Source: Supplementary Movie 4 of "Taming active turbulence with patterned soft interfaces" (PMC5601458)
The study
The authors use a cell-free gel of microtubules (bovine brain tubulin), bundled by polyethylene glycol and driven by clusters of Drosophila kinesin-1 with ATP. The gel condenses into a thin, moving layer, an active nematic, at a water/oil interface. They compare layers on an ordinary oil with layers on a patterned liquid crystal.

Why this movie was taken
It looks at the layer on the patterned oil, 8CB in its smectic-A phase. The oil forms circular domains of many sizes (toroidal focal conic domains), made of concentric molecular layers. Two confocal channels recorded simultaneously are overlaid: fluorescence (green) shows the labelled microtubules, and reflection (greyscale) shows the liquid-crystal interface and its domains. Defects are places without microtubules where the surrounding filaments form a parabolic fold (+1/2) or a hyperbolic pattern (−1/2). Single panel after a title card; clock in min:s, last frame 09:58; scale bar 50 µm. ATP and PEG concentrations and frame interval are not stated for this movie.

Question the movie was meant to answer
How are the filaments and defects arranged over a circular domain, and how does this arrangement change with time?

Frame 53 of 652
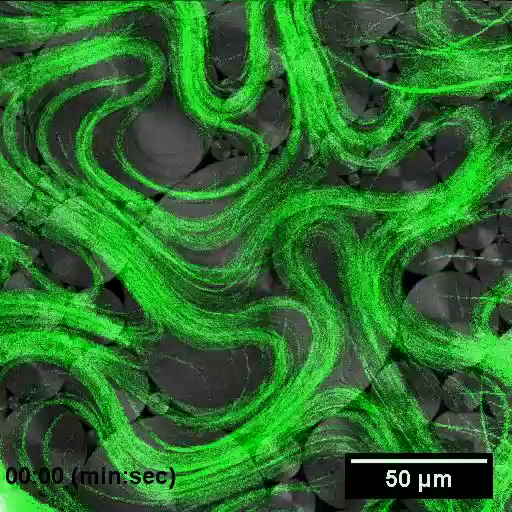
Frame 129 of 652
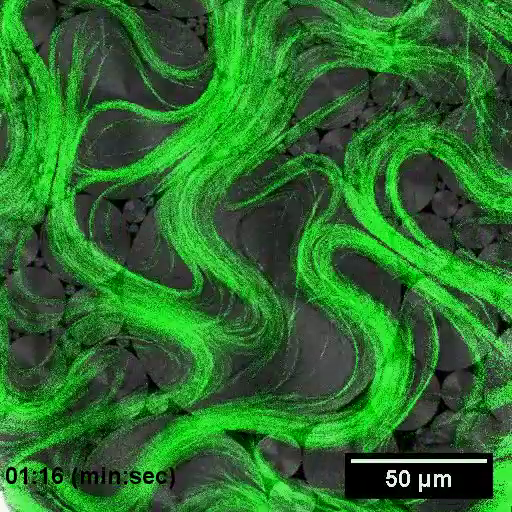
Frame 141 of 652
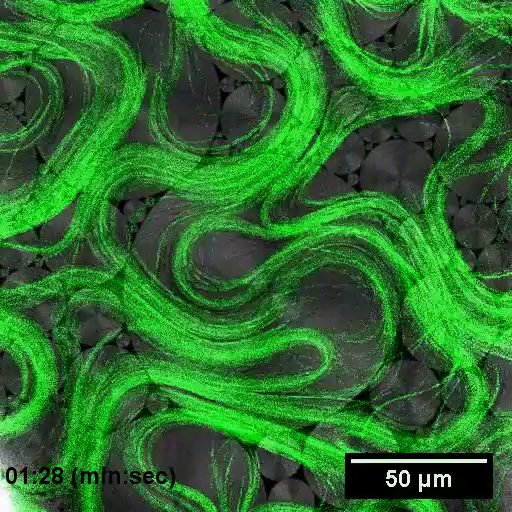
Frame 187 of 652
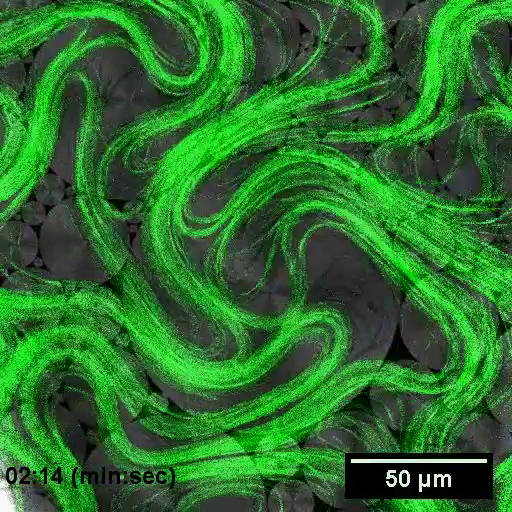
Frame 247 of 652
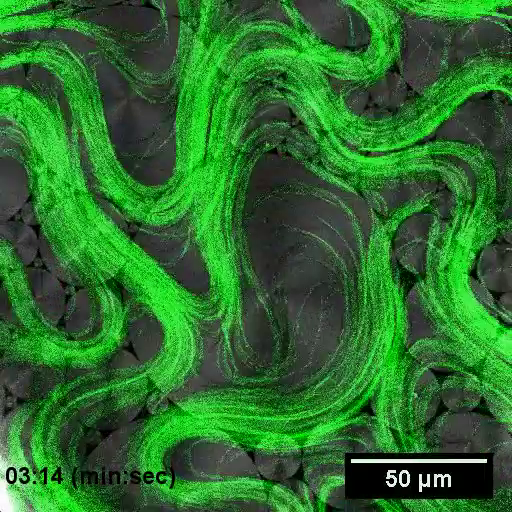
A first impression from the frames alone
Rotation sense survives many rebuilds of the large vortex, as if the memory lies outside the folds. Seen: the large domain circulates counterclockwise throughout, although its interior empties, its rim breaks and its two +1/2 folds are replaced many times by bundles from neighbouring streams. The upper-left domain reverses briefly near 06:08 and lastingly near 07:24, the second time as it empties. Inference: the folds cannot store the sense because they are replaced. Memory may sit in surviving rim streams, in the surrounding flow, or in a fixed asymmetry of the domain neighbourhood. Losing the rim band would then erase it, giving a minimum filament content for keeping handedness.

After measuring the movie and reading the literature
Large swirl keeps direction; neighbour flips several times
One microtubule swirl over a 96 µm oil domain kept turning the same way through all 14 emptying cycles in 10 minutes, while the swirl on the one neighbouring 74 µm domain changed direction five times, the last two marginal, although its geometry did not change.

The film shows kinesin-driven microtubule bundles over circular smectic domains. The reader saw that the large central swirl always turns one way while its neighbour does not. That is correct. Optical flow, tested on synthetic rotations and by forward and reversed warping of real frames, gives counterclockwise motion in 298 of 298 intervals for the 96 µm domain, with no sign change after any of 14 losses of interior filaments. The 74 µm upper-left swirl turns clockwise for six minutes, flips at 370 s, back at 392 s, again at 450 s for 130 s, and wavers at 580-592 s.

The explanation offered was a memory outside the folds, perhaps in the rim, lost when filaments run out. The direct tests, ablation and refilling, cannot be run here, and the measurements available go mostly against it. In the large domain the rim nearly stopped at 27 s (0.05 µm/s) while the interior turned at 0.85 µm/s. In the one rebuild inspected frame by frame, a thin S-shaped strand still turns as new streams enter and curl the same way. Inheritance by new folds fits this, but no filament was followed.

Filament content is no clean threshold. Two of five sign changes follow deep emptying, one the deepest of all; but four earlier comparable emptyings brought no flip, and the 392 s return came when full. Rim content was high at the first reversal. Fixed geometry did not dictate the sense, though a clockwise bias is possible. The surrounding flow remains open: it reached zero first in two of four changes, yet not in the others, and it is continuous with the swirl.

Elsewhere, 4 of 4 swirls of 39-49 µm in Movie 2 and 3 of 3 of 62 µm or more in Movie 5 kept their sense. Of 15 measured swirls of at least 39 µm, four changed sign; of five of at least 60 µm, only the upper-left one. None of 382 overlapping circles on ordinary oil kept its sign. Sign changes fall with size over texture length (Spearman -0.85, 29 swirls), but the ratio was chosen afterwards, the movies differ, and the upper-left swirl itself is an outlier.

The paper already states that handedness is randomly selected and preserved; the figures opened and the supplement text show no reversal. What is left is a qualification from one domain in one ten-minute film. Longer films of many domains would show whether handedness has a size-dependent lifetime.

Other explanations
1. Rim band stores the sense. About 10%. For: UL rim content was at its lowest before 450 s. Against: at 370 s it was at the 85th percentile; the large rim slowed to 0.05 µm/s with high rim content and the sense survived. Not tested by ablation.
2. Minimum filament content. About 20% as contributing factor. For: the deepest UL emptying (9; next lowest 20) preceded 450 s, and 370 s followed an emptying to 22; that is 2 of 5 sign changes. Against: UL emptied to 20-26 at 43, 113, 155 and 265 s with no reversal (0 of 4), the large domain to 19-20 twice with none, and 392 s reversed when full.
3. Fixed neighbourhood asymmetry dictates the sense. Under 10% for UL, which turned both ways with the same neighbours; untested for the large domain, never reset. UL was clockwise 74% of the time, so a bias is not excluded.
4. Surrounding flow as trigger. About 35%. For: correlation 0.77 with flow just outside (best lag +2 s, one frame); outside flow (away from the large domain) reached zero about 6-10 s before 370 s and about 16 s before 450 s, i.e. ahead in 2 of the 4 changes examined. Against: no lead at 392 s or 580 s; radius-resolved flips are nearly simultaneous, interior slightly first at 450 s; the outside ring is continuous with UL's own flow, so cause is not separable. This partly keeps the reader's 'surrounding flow' option open.
5. Gear coupling to the large domain. Little support: large-domain speed 2.46 vs 2.50 µm/s for the two UL senses, correlation 0.07.
6. Optical-flow aliasing. Unlikely after the synthetic and warp tests.

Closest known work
Nearest paper opened: PMC5601458 (the source). Same: preparation, preserved and randomly chosen handedness, size threshold for trapping. Left as new: in its own Movie 4 one 74 µm swirl reverses, and sign changes grow rarer with size.
Abstracts only, not opened: PMC9637202 (confined active nematics with walls, boundary layers of negative defects); PMC6203773 (bacterial vortex lattice, counter-rotating neighbours); PMC8452819 (simulated microtubules in an optical trap, spontaneous circulation).
Lead from memory, unchecked: Opathalage et al. 2019, active nematics in hard-walled discs with circulating states; reversals there may already be described.

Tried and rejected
Rim or total content as predictor of reversal (inconsistent over five sign changes); gear coupling (correlation 0.07); outside-in invasion of reversed flow (nearly simultaneous over radius); optical-flow aliasing or wrong sign; fading of the signal (mean green 110-112 throughout). Diameter alone orders the pooled swirls less well than the ratio. Five literature searches found no matching report; weak evidence, since only openly licensed titles and abstracts are searched. Not possible here: ablation, refilling, hours-long records.

